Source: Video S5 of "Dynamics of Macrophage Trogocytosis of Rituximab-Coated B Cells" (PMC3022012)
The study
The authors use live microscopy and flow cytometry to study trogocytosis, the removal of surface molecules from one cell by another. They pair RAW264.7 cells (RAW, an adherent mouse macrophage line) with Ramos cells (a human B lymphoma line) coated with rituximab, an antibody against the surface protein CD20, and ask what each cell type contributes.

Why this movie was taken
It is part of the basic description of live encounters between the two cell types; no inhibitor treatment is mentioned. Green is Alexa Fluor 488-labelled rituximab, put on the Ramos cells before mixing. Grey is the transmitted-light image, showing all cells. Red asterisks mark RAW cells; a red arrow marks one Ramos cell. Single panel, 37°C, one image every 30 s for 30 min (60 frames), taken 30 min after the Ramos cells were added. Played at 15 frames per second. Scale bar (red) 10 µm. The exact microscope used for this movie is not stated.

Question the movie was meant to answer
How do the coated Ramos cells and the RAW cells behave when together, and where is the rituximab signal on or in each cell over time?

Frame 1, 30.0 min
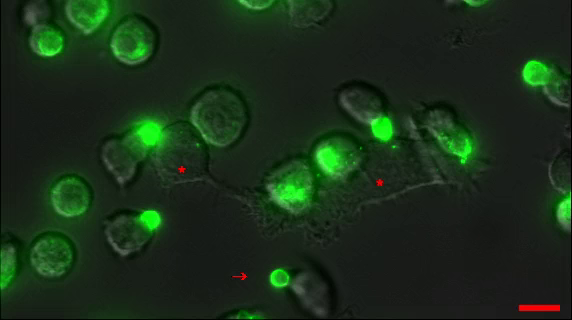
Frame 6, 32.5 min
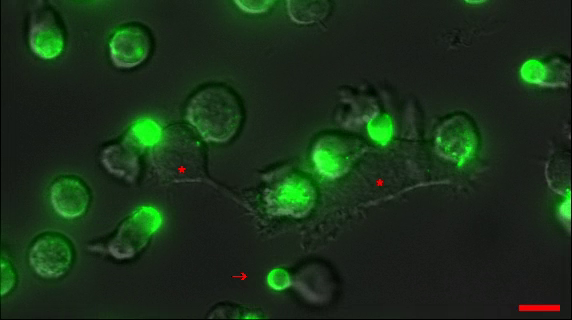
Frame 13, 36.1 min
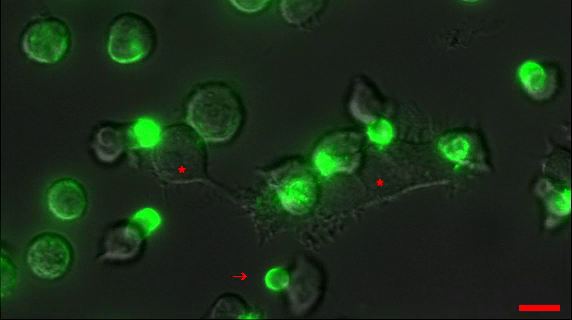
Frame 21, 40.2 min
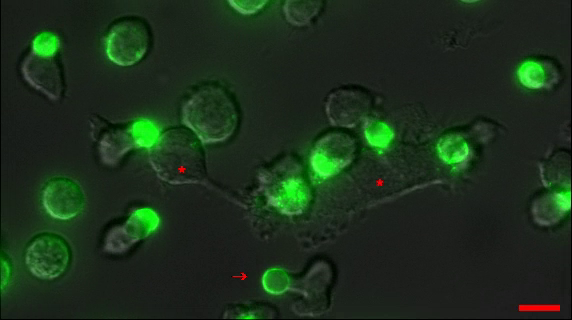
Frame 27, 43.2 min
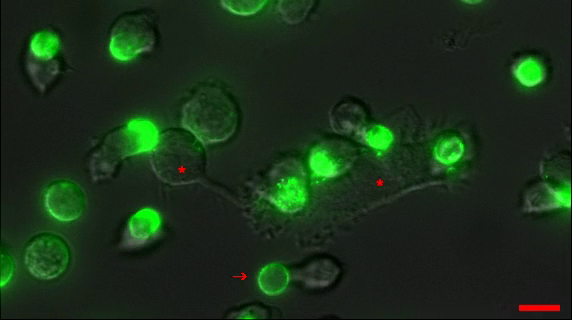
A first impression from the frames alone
Antibody-rich poles act as fixed pivots even where no macrophage holds them. Seen: the arrowed bulb and the cap of the cell below the left macrophage stay near the same place for most of 30 min while their fronts swing, branch and retract. The cells hardly travel despite very active fronts. Known: migrating lymphocytes normally drag the uropod along. Inference: the cap itself may adhere to the substrate, through antibody Fc tails, protein on the glass or an unseen thin macrophage process. This would make rituximab caps anchors that stall migration. A weakly adherent front with no traction would also give little displacement.

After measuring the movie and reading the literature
Lymphoma cells held in place by their tails
Six of the seven polarised lymphoma cells tracked stayed in one place, their antibody-rich tail almost still while the front moved about, and the source paper already describes this as a tail stuck to the surface.

A polarised lymphocyte has a protruding front and a rear knob, the uropod. Here rituximab, bound to CD20, gathers on the uropod. The first reader noticed two such knobs staying put while their fronts swing, and suggested that the antibody-rich cap anchors the cell.

First, the limits. Whether the cap sticks to the glass, and whether the antibody matters, cannot be tested in these movies: none images the contact, applies flow or uses uncoated cells. Two measurements speak against a special anchor. Round cells without a cap hold still equally well, ending about 0.9 and 1.4 µm from the debris reference. And in Video S2 a polarised cell carries its bright rear 53 µm in 12 min.

The observation itself holds. Six of seven caps I could follow stay in place: five of five in this movie, one in S1, none in S2. This is a convenience sample, and two of the five were followed only for 11-13 min. After correction for drift, net cap movement in this movie is 0.3-4.3 µm, whichever of three references is used. Fronts were measured in three cells and always moved more than the cap: 2.35 against 0.5 µm RMS below the left macrophage, 2.8 against 1.1 in the arrowed cell, and 6.4 against 0.9 in S1, where no other cell is in view. The arrowed bulb keeps its place but swells and fades.

The best explanation, about 80% likely, is an adherent uropod with a poorly attached front. A blurred front beside a sharp bulb supports this in the arrowed cell but not in the lower-left one. A front that simply has no traction is the main rival.

The source paper already says this. In most cases, it states, cells 'squirmed' in one location with a CD20-positive uropod adherent to the substratum, while others moved over extended distances; the Figure 1 legend repeats that Ramos cells adhere by a uropod. It adds that the behaviour is independent of rituximab (data not shown), which argues against an Fc glue. An adhesive rear is also known in T cells through VLA-4.

So still caps and moving fronts are seen; adhesion is inferred by me and stated by the authors; an antibody-specific cause is untested and unlikely; and caps do not stall migration as a rule. Only the displacement numbers are added.

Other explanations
1. Antibody Fc or rituximab glues the cap to glass: about 5%. For: rituximab is concentrated there. Against: the authors say the motile, shape-changing behaviour is independent of RTX (data not shown; this may not cover adhesion strength), and a rituximab-rich rear travels in S2. Untested here.

2. Hidden thin macrophage process: about 5%. Against: S1 has no other cell visible. Not excluded in the main movie.

3. No special adhesion, merely a front without traction: about 13%. For: round cells are just as stationary. Against: caps stay nearly still while the attached front swings several µm, where a free cell should recoil (inference); the authors call the uropod adherent.

4. Drift or tracking artefact: about 2%. Three drift references agree within about 1.5 µm, and the same kind of tracking finds the S2 mover.

Claim that caps stall migration in general: not supported. S2 is a counterexample, and the paper describes both squirming and travelling cells.

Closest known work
PMC3022012 (source paper, opened): same cells, same observation, same adherent-uropod reading. Left as new: only displacement numbers for seven cells.
PMC8058417 (opened, passages): in human T cells, polarisation enhances adhesiveness at the rear for VLA-4 and at the front for LFA-1. Same: an adhesive rear. Differs: T cells, coated integrin ligands, no CD20.
PMC7010256 (opened, passages): polarised CLL B cells with CD50 in the uropod; substrate anchoring not described in the passages read.
PMC2965768 (abstract only): T cells contact other cells through uropods; not glass.

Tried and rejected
Single-frame debris matching failed (correlations 0.1-0.2); its displacements are discarded. The first front segmentation included a neighbour and the overlay arrow. The cap tracker is unreliable on evenly stained round cells, so template tracks were used for them. Front sharpness as evidence of lifting holds in the arrowed cell but not the lower-left one. S3 and S4 do not test free caps. S6 and S7, on rituximab within RAW cells, were not opened.

